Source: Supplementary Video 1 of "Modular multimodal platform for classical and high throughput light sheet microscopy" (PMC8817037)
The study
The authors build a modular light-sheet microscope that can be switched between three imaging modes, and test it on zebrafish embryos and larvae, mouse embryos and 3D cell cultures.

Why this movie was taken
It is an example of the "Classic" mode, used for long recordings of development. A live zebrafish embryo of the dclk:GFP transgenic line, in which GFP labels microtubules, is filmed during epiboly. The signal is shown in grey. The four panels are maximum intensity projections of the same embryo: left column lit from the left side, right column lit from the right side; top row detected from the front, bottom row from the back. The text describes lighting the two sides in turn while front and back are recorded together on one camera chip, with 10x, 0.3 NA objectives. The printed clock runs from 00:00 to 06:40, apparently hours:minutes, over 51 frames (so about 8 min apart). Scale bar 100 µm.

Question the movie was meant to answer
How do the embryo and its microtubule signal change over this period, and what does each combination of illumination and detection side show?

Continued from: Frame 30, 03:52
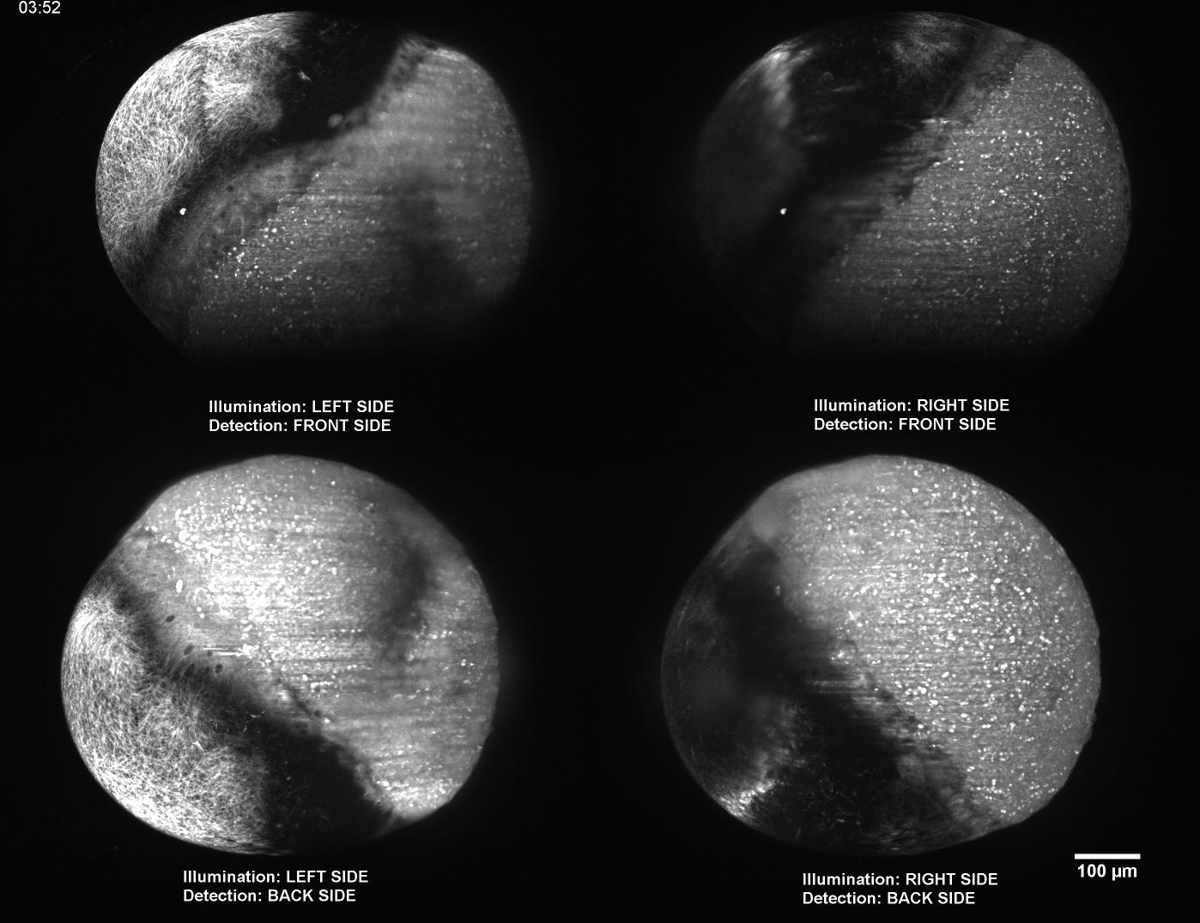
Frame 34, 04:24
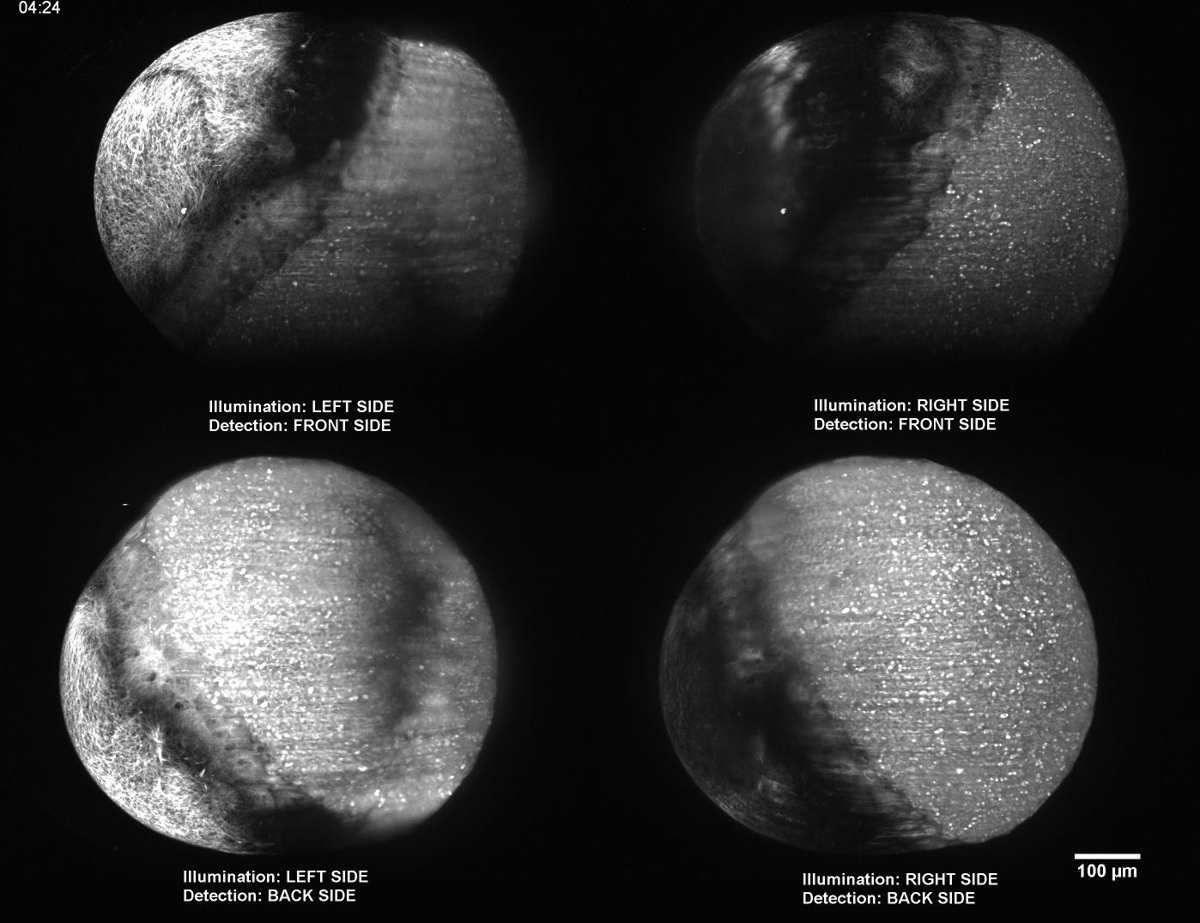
The blastoderm and its syncytial fringe are taking over more of the visible yolk, while roll seems to slow. On the back, the dark yolk syncytial spots travel about 45-60 µm toward bare yolk by about 04:08, then about 20-25 µm more, whereas on the front the dense-cell edge recedes, the mesh moves about 40-55 µm with it, and a broad fringe with many rounded dark spots is exposed. These opposite shifts still favour roll. Roll alone would not bring margin and mesh together, yet the wide filament-poor gap on the lower back largely closes, so spreading over the yolk, or yolk-surface shortening ahead of the margin, probably contributes.

Within the back mesh, Dclk-GFP filaments gather into a bright, star-like focus by about 04:08 that persists near the belt. This is probably a yolk microtubule aster. Such asters are known in this reporter line but not in untreated wild-type embryos; they sit in membrane depressions, and their γ-tubulin and growing microtubule ends mark them as organising centres (PMC8904445). Nucleation itself is not shown here. On the front, a curved dark line divides the mesh, as between aster domains. Fine filaments still run from the fringe across the narrowed belt, so the array remains connected to the syncytial zone.

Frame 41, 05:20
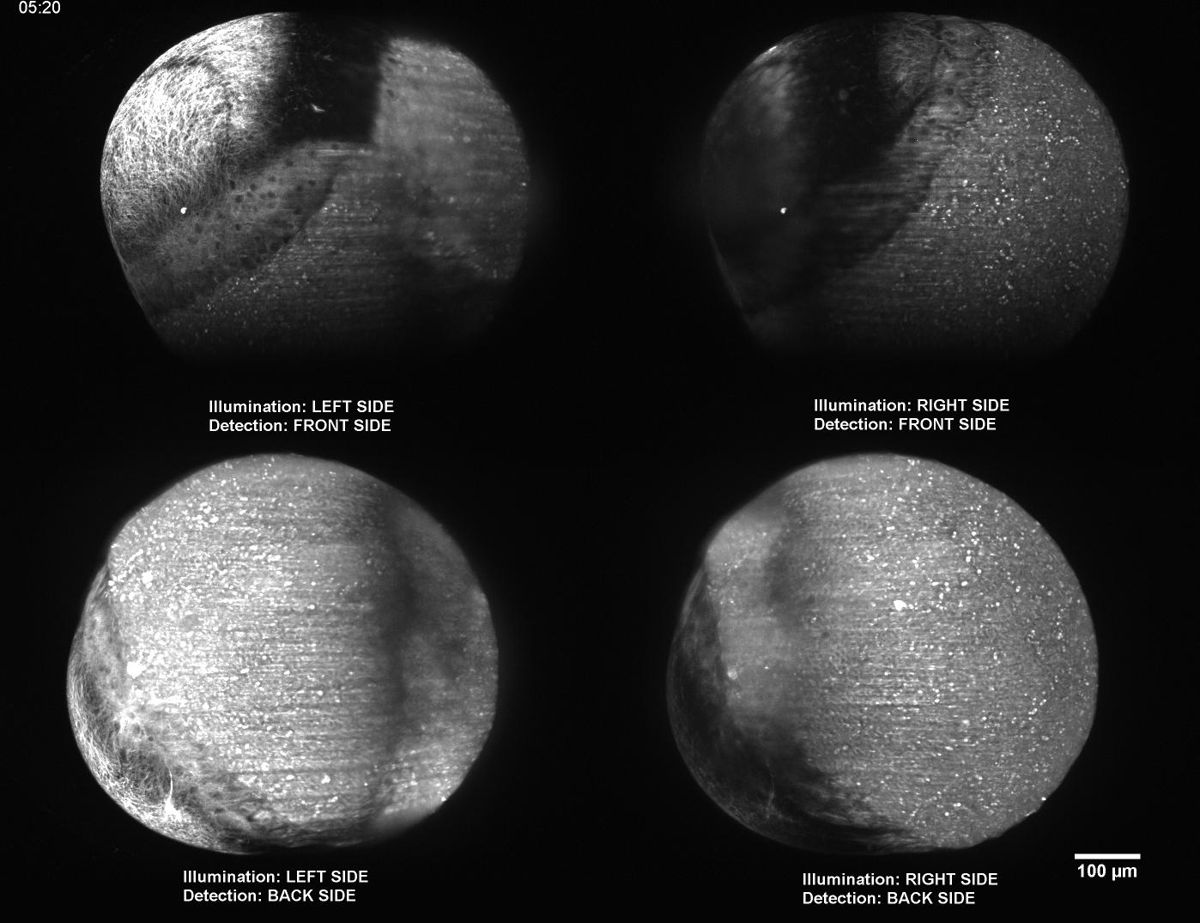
The blastoderm now closes over the yolk from both views, so true epiboly contributes more than in the preceding rolling phase. On the back, the dense cells advance roughly 50 µm and cover much of the grey fringe, leaving a narrow crescent of yolk mesh. On the front, the fringe with its dark round spots, probably yolk syncytial nuclei, stops receding and its leading edge gains an estimated 30-40 µm. The earlier roll pushed one edge forward and the other back. The exposed mesh is also displaced, about 40 µm on both faces and in mirror-image directions, so an in-plane turn or compression of the yolk surface carries part of these gains.

The front belt narrows until the fringe nearly meets the dense microtubule mesh. This fits syncytial cytoplasm moving into the array, though yolk-surface shortening is also possible. The embryo's outline develops a sharper corner at the back margin and flattens at the lower front flank, as expected if the margin constricts the yolk like a drawstring; actomyosin remains unlabelled.

The star-like Dclk-GFP focus lengthens into a spike pointing toward the margin. Asters in this line are known to stretch along the animal-vegetal axis and move toward the blastoderm as it approaches (PMC8904445), so this is probably the same aster being drawn in; a surface fold could also contribute.

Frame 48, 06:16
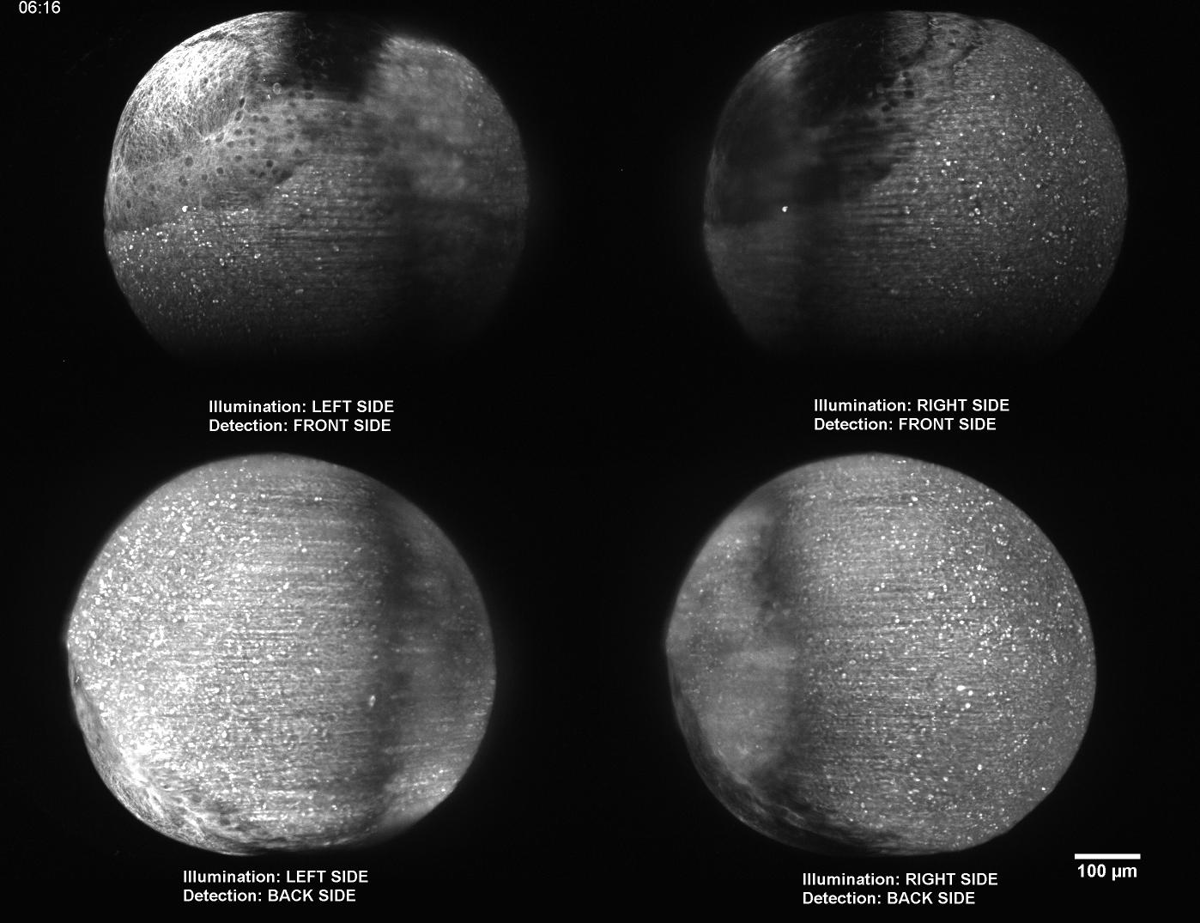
The blastoderm is closing rapidly over the yolk from both sides. On the front, dense cells advance steadily by roughly 70-90 µm in projection along the middle and over 100 µm on the left flank. On the back, they cover nearly all of the remaining crescent. The exposed patch shrinks from both faces, so the embryo makes real epiboly progress. The front yolk mesh nevertheless moves about 50-75 µm toward the upper limb, so much of the front gain is carried by turning of the embryo or compression of the yolk surface.

The syncytial fringe moves ahead of the cells, carrying dark round spots, probably its nuclei, into the former filament-poor belt. The fringe narrows modestly, so the dense cells are beginning to catch up. From about 05:52, bright Dclk-GFP strands gather between the leading spots where fringe meets yolk mesh. Compression of microtubules by the advancing or contracting syncytial layer could bundle them there, and thick bundles are known to form as the blastoderm reaches yolk asters (PMC8904445).

The remaining front mesh becomes a rounded, still filamentous patch, so closure is incomplete. The outline's corner travels with the margin as the covered flanks round up, consistent with a moving constriction. The back spike disappears, probably taken in beneath the blastoderm as asters are known to be, or dispersed.

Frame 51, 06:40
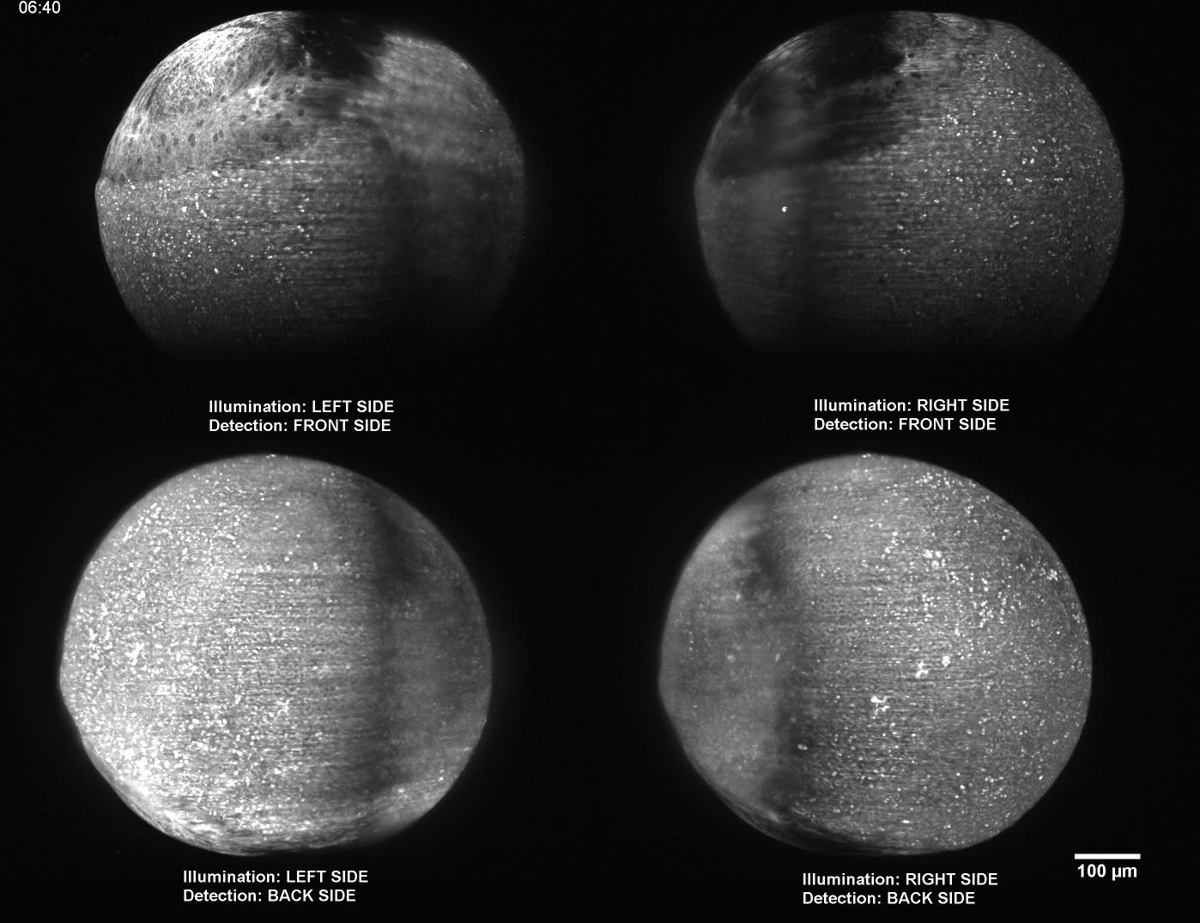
The blastoderm is still closing over the yolk, but the recording ends before it is enclosed. On the front, dense cells advance by roughly 70-80 µm on the left flank and 45-55 µm nearer the middle, and on the back only a thin sliver at the lower edge remains uncovered. The yolk mesh ahead also shifts by about 40-50 µm in a similar direction, so part of this gain is movement of the whole surface. The outline's corner moves with the margin, again fitting a constriction there.

The syncytial fringe also advances, its dark spots (probably nuclei) pushing into the shrinking microtubule patch. The fringe becomes streakier and its border with the mesh less distinct, so compressed filaments may be merging with the syncytial cytoplasm; loss by disassembly is not resolved. The surviving mesh is seen mainly with left light from the front.

On the back, irregular, lobed bright clusters appear from 06:24 and can be followed for about 16 min, by when they are breaking into separate bright dots. Fragmenting dying cells, extruded cells or small groups of dividing cells are all possible; three frames cannot tell them apart.

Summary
The zebrafish blastoderm spreads over a single large yolk cell, coupled to the yolk syncytial layer at its margin. Known work has yolk microtubules aiding this spread and a marginal actomyosin band pulling; this movie labels only microtubules. At 00:00 the blastoderm covers most of the front but only one edge of the back, and Dclk-GFP shows a dense filament mesh over bare yolk. Until about 00:56 the margin and yolk mesh shift together, so little is gained, while nuclear foci fade and filaments gather into tracts. Spreading then resumes. By 02:48 a filament-poor belt, still crossed by fine filaments, separates margin from mesh, and the mesh starts dividing into lobes. The embryo rolls slowly from the start and fastest from about 03:12 to 04:08, so margin shifts overstate or hide true advance. A syncytial fringe with dark round spots, probably nuclei, becomes exposed, and a star-like focus, probably a microtubule aster, forms by 04:08. From 04:24 to 06:40 both views gain blastoderm, best explained by epiboly plus some turning of the embryo or compression of the yolk surface. The mesh shrinks to a small patch, the outline develops a corner at the margin, and closure remains incomplete.

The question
The movie answers partly. Comparing 00:00, 02:48, 05:20 and 06:40 clearly shows blastoderm replacing exposed yolk and the microtubule mesh shrinking. It cannot separate filament disassembly from displacement or covering, and roll, seen as movement of the yolk mesh itself, weakens speed estimates. Dclk reporters also reshape the yolk array: lobes and asters are known in this line but asters are absent from untreated wild type, and embryos with many asters are delayed (PMC8904445), so this array need not match a normal one. Left light reveals mainly left-side mesh and right light mainly right-side tissue, with a dark central strip because yolk probably blocks or bends light. The back best shows yolk mesh early (00:00, 02:48); the front with left light best shows the syncytial fringe and last mesh (05:20, 06:40). Front with right light best shows right-side blastoderm. Both light directions and both detection sides are needed.

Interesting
1. The ragged gap in the yolk mesh at 00:00 fills before 02:48. The array may repair itself by regrowth or inward spread. Filling is fairly certain, although roll carries the area toward the limb; mechanism is unknown. Laser-ablate a patch and track EB3 comets.

2. A filament-poor belt opens ahead of the margin by 02:48, the mesh beyond splits into lobes, and a star forms in it by 04:08 that later stretches toward the margin (05:20). Migration of aster domains off the margin, local depolymerisation or syncytial contraction could produce the belt. Belt and star are clear, their cause is not. Image actin, yolk-surface beads and microtubules together, comparing high and low Dclk levels with a weaker microtubule label.

3. A broad fringe with dark spots lies ahead of the dense cells on the front at 05:20, and narrows later. Deep cells may lag the syncytial layer there, unevenly around the embryo. I am moderately confident of the lag; nuclear identity is inferred, and roll affects its apparent width. Label syncytial nuclei, enveloping layer and deep cells separately in an embryo held still, and compare sides.

